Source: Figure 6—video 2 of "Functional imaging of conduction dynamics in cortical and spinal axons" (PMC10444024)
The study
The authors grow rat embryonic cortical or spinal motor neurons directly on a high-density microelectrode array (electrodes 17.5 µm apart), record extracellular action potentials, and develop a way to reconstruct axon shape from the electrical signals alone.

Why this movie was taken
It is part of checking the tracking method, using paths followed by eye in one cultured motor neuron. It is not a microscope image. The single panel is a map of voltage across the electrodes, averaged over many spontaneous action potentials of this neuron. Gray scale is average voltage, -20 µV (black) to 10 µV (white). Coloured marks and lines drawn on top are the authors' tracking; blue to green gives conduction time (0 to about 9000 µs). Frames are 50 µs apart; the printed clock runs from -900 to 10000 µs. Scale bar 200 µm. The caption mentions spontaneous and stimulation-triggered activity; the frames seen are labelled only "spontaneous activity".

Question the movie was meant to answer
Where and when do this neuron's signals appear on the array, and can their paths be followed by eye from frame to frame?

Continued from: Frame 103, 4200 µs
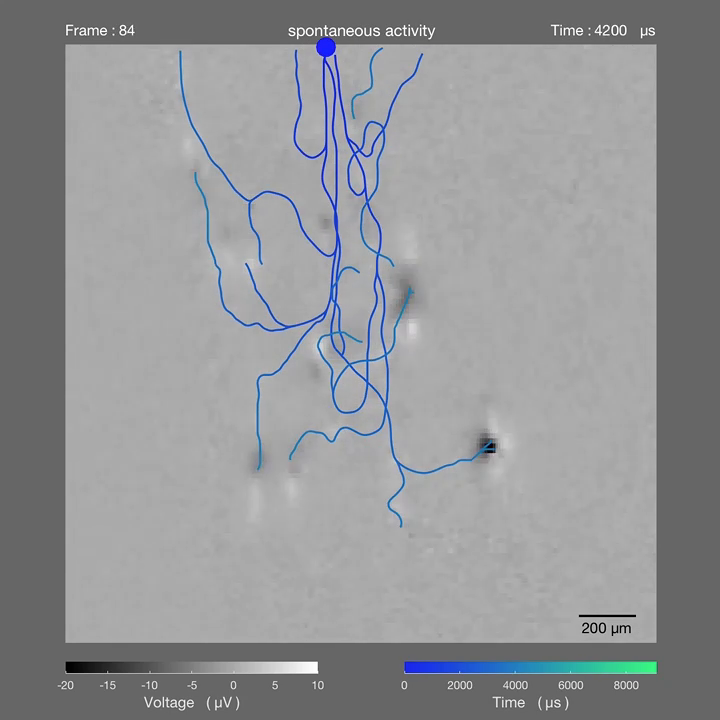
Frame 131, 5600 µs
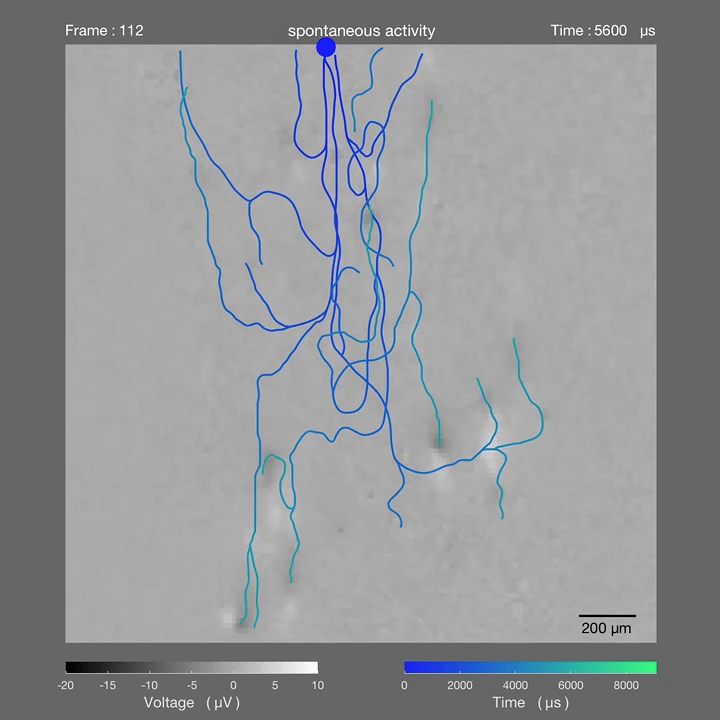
The spike peaks and then divides at the strong main-front site. Its sink grows to a broad maximum near 4450 µs and spreads by 4650 µs, as three diverging tracks leave it. By 4900 µs the site is strongly positive between weaker sinks in two daughters, fitting outward repolarising current plus return current to those sinks. The delay at 4200 µs thus probably reflected charging several branches. One daughter falls silent and another fades, as short, thin terminals might. The third turns back and still conducts, its sink only 1 to 3 µV deep but led by its own positivity.

The parallel branch's inner axon also divides. One arm runs toward the starting edge (about 0.5 m/s). The other fires the positive patch I read as repolarising, so that patch was at least partly return current from membrane about to fire. Its sink now nears the main branch, with positivity ahead.

The inner axon's sister branch did not end in its undetectable stretch: its track turns beside the parallel branch and a weak sink moves toward the starting edge, covering about 0.3 mm (0.2 m/s). The looping branch gives no further signal of its own. The far-running branches approach the opposite edge, one forking and the other sending a collateral backward that fires a formerly positive site. The edge-entering signal has faded.

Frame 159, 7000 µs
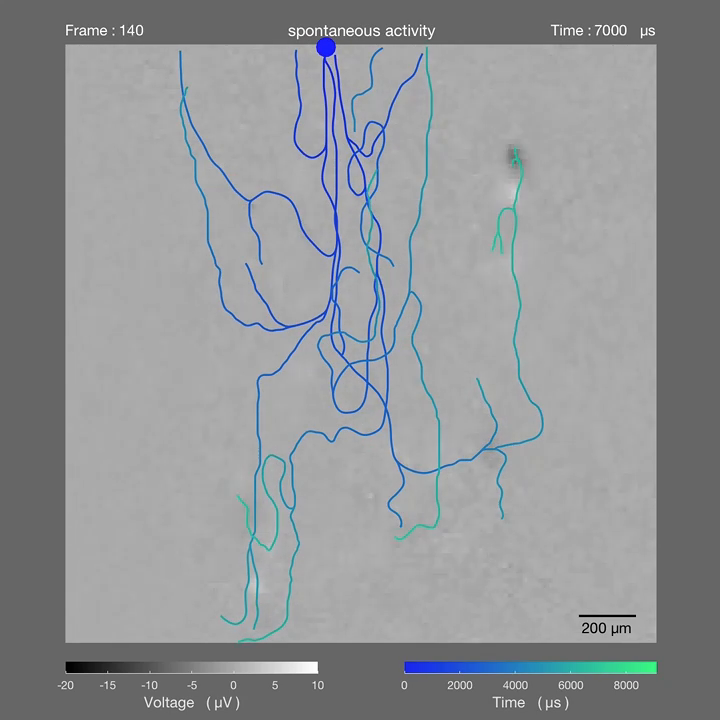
The spike is finishing in most of the axonal tree, but one distal axon still conducts clearly. The branch that turned back at the last main-front division has run about 0.7 mm toward the starting edge (roughly 0.5 m/s). Its signal stayed weak, a sink of 1 to 2 µV behind slight positivity, until stronger positivity rose ahead from about 6200 µs. That region turned negative by 6500 µs (about -5 µV), and the sink moved on to about -6 µV at 7000 µs with positivity behind, fitting sodium entry and outward repolarising current. A stretch with more membrane or closer electrode contact could explain the increase. A collateral turns back and forks with little detectable signal.

The parallel branch's inner arm peaks near 5850 µs (about -7 µV) and crosses the main branch, continuing beyond. No new spike spreads along the main branch, consistent with separate axons. The backward collateral bends again and fires its positive site around 6300 µs, then fades after another turn. Other fronts reach the array's edges or fall silent, so leaving and ending cannot always be distinguished.

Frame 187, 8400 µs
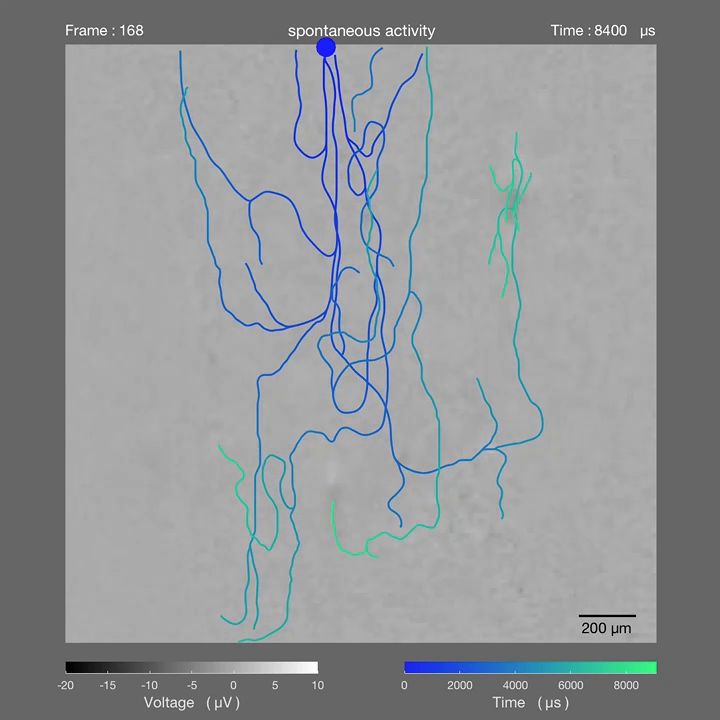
The spike is dying out in the fine distal branches of the last clearly active axon. Its sink faded by 7250 µs while the adjoining positivity brightened, and tracks fanned out and turned back through that region. As the positivity faded, a weak sink (about -3 µV) appeared first on a side twig around 7600 to 7900 µs; another (about -1.5 µV) stood where the backward tracks cross by about 8150 µs and is now subsiding. I read that positive patch as mainly repolarising current at 7000 µs; it probably also included return current from backward-running branches about to fire. The parent axon had fired there shortly before and may still be refractory, so thin collaterals are a likelier source of these late sinks than re-excitation. Lags of 0.6 to 1 ms suggest slow terminal conduction, although overlapping branches blur the path.

Elsewhere, the parallel branch's inner arm continues about 0.45 mm (roughly 0.3 m/s) and gives off a short fork, with faint positivity now ahead and a weak sink at its tip. The backward collateral stops after about 0.2 mm, with almost no detectable current. Earlier axon stays quiet, with no time-locked second spike.

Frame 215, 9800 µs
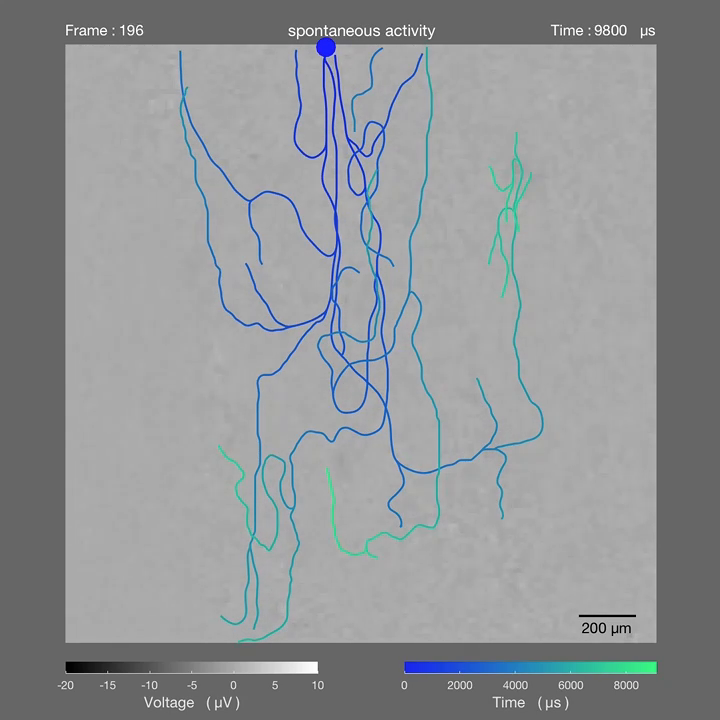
The spike has nearly run its course in the recorded part of the neuron, leaving only faint late currents at its last active endings. The parallel branch's inner arm is the last to be tracked: its front covers about 110 µm by 8750 µs (roughly 0.3 to 0.4 m/s), followed by a weak sink near -1.7 µV around 8450 to 8550 µs, and then stops. Positivity at the track's end rose to about 1 µV near 9000 µs, faded by 9500 µs and has become a faint negativity of about -1 µV at 9800 µs. A late, weak spike in a thin terminal would give that order; a slow tail of the preceding spike or of the signal processing is also possible.

In the fine distal branches, the last modest sink is nearly gone by 8650 µs, fitting sodium channel inactivation and repolarisation. A fainter, broad negativity has begun there since about 9500 µs, too weak and stationary to call a new spike. The drawn paths remain as a record of where the spike went, while the rest of the axon is electrically quiet.

One spike has thus traced a branched tree over about 9 ms. Strong moving sinks could be followed by eye; crossings and nearly silent terminals remain uncertain, as does the soma's position.

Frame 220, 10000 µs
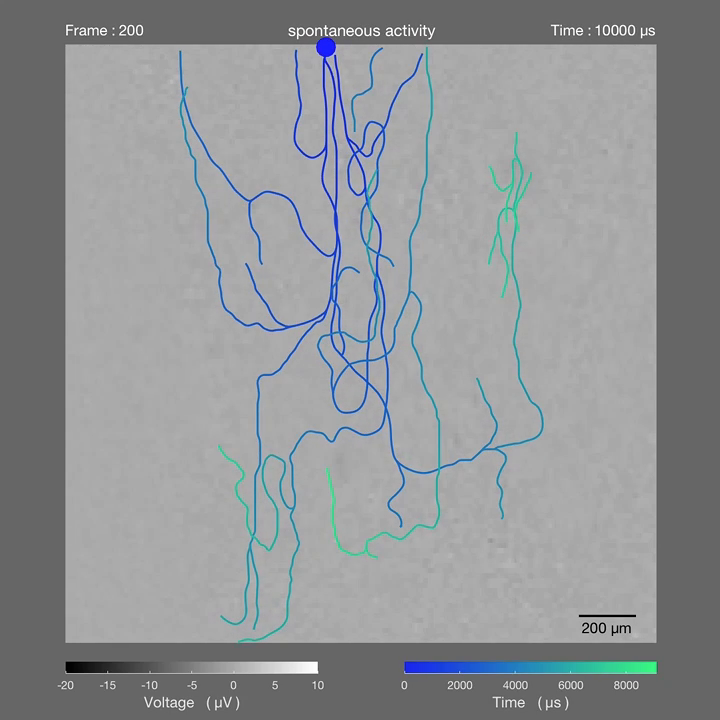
The neuron is almost electrically quiet over these last 200 µs. Voltage sits near 0 µV along nearly all the traced axon and no track lengthens, so no moving spike can be followed on the array. Two faint negativities persist at the endings that fired last, about -1 µV at the end of the parallel branch's inner arm and somewhat less among the fine distal branches. Both exceed the background when averaged over a few electrodes and frames, and they sit on recently active axon, so they are unlikely to be noise alone. Neither travels, so they probably reflect slow late current in terminals or a slow tail of the averaged spike. The scattered specks elsewhere form no moving sink and are probably residual noise.

This near-quiet means that no strong current remains time-locked to the averaged spike. It does not show that every axon is silent: very thin terminals could carry currents below detection, and spikes at variable delays would average out. Sodium channels are probably recovering from inactivation, but that recovery produces no signal here. The tracks record where this spike could be followed, not the neuron's complete anatomy.

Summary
One cultured rat motor neuron conducts a spike along a branching, probably unmyelinated axon. At each active stretch, sodium entry makes the extracellular voltage negative. Local-circuit current leaves the membrane ahead, making it positive and charging it toward threshold, so positive sites repeatedly became sinks.

The neuron was electrically quiet at -900 µs. Its spike appeared at one array edge between 50 and 500 µs, already along about three closely parallel paths, and travelled about 0.85 mm by 1850 µs, roughly 0.6 m/s. From about 1050 µs it invaded side branches. The main front made strong sinks at 2250, 2850 and 3200 µs, slowed to about 0.25 to 0.35 m/s, then fired a large site at 4200 to 4450 µs and divided. Some branches fell silent or reached array edges. Others turned back, including one whose sink deepened to about -6 µV near 7000 µs. Fine distal branches faded by about 8650 µs and tracking ended near 8750 µs. Only negativities of about 1 µV remained at the last active endings at 10000 µs.

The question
The movie answers it partly, and clearly for the strong signals. The spike enters at one edge by 500 µs, spreads through the centre and side branches by 2250 to 3350 µs, reaches far regions by 5600 µs, and ends distally near 8750 µs. Successive sinks with leading positivity make the main front easy to follow (500 to 4450 µs), as are many side branches (1850 to 3350 µs). Crossing axons, stationary sinks and weak stretches (1 to 2 µV between 5000 and 6300 µs, and terminals after 7000 µs) leave identity uncertain. Parallel fibres sharing one sink can also mimic a branch point. In the authors' stimulation movie of the same neuron, a spike started on the far main axon ran back to the starting edge and re-entered along the neighbouring fibres about 1 ms later, so these fibres join at or beyond that edge. The tracks are the authors' reading and do not independently confirm anatomy. The soma is not located; the authors place the stimulated initial segment about 150 µm inside the entry edge, but here the sink appears first at the edge itself.

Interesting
1. The main spike slowed before the large site that then sent out three tracks (3800 to 4900 µs). Charging several daughters could delay threshold. With stimulation near the start, the same site again turned positive before a sink beyond -20 µV, about 0.75 ms after the preceding branch site rather than about 1.1 ms, so the wait recurs but its length varies. Confidence is moderate, because electrode coupling can hold a sink in place. Imaging the labelled axon's diameter and branch points alongside recording would test this.

2. Two facing arms approached within about 150 µm (2450 to 3100 µs). Their sinks then merged, and a weak sink of 2 to 3 µV shifted about 90 µm past the meeting place by 3750 µs before vanishing near 4050 µs. A thin fibre may pass there, or two overlapping endings may fade unevenly; annihilation would require a continuous loop, which is unlikely for a neuron. Confidence is low. Sparse labelling would show whether they join, and stimulating one arm would show whether its spike crosses.

3. The branch that turned back carried only 1 to 2 µV until about 6300 µs, then made a sink of 5 to 6 µV and fine branches. Its thickness, sodium channel density or electrode contact may vary along its length. The change is clear, its cause uncertain. Channel immunostaining and measuring axon-electrode distance could separate these.

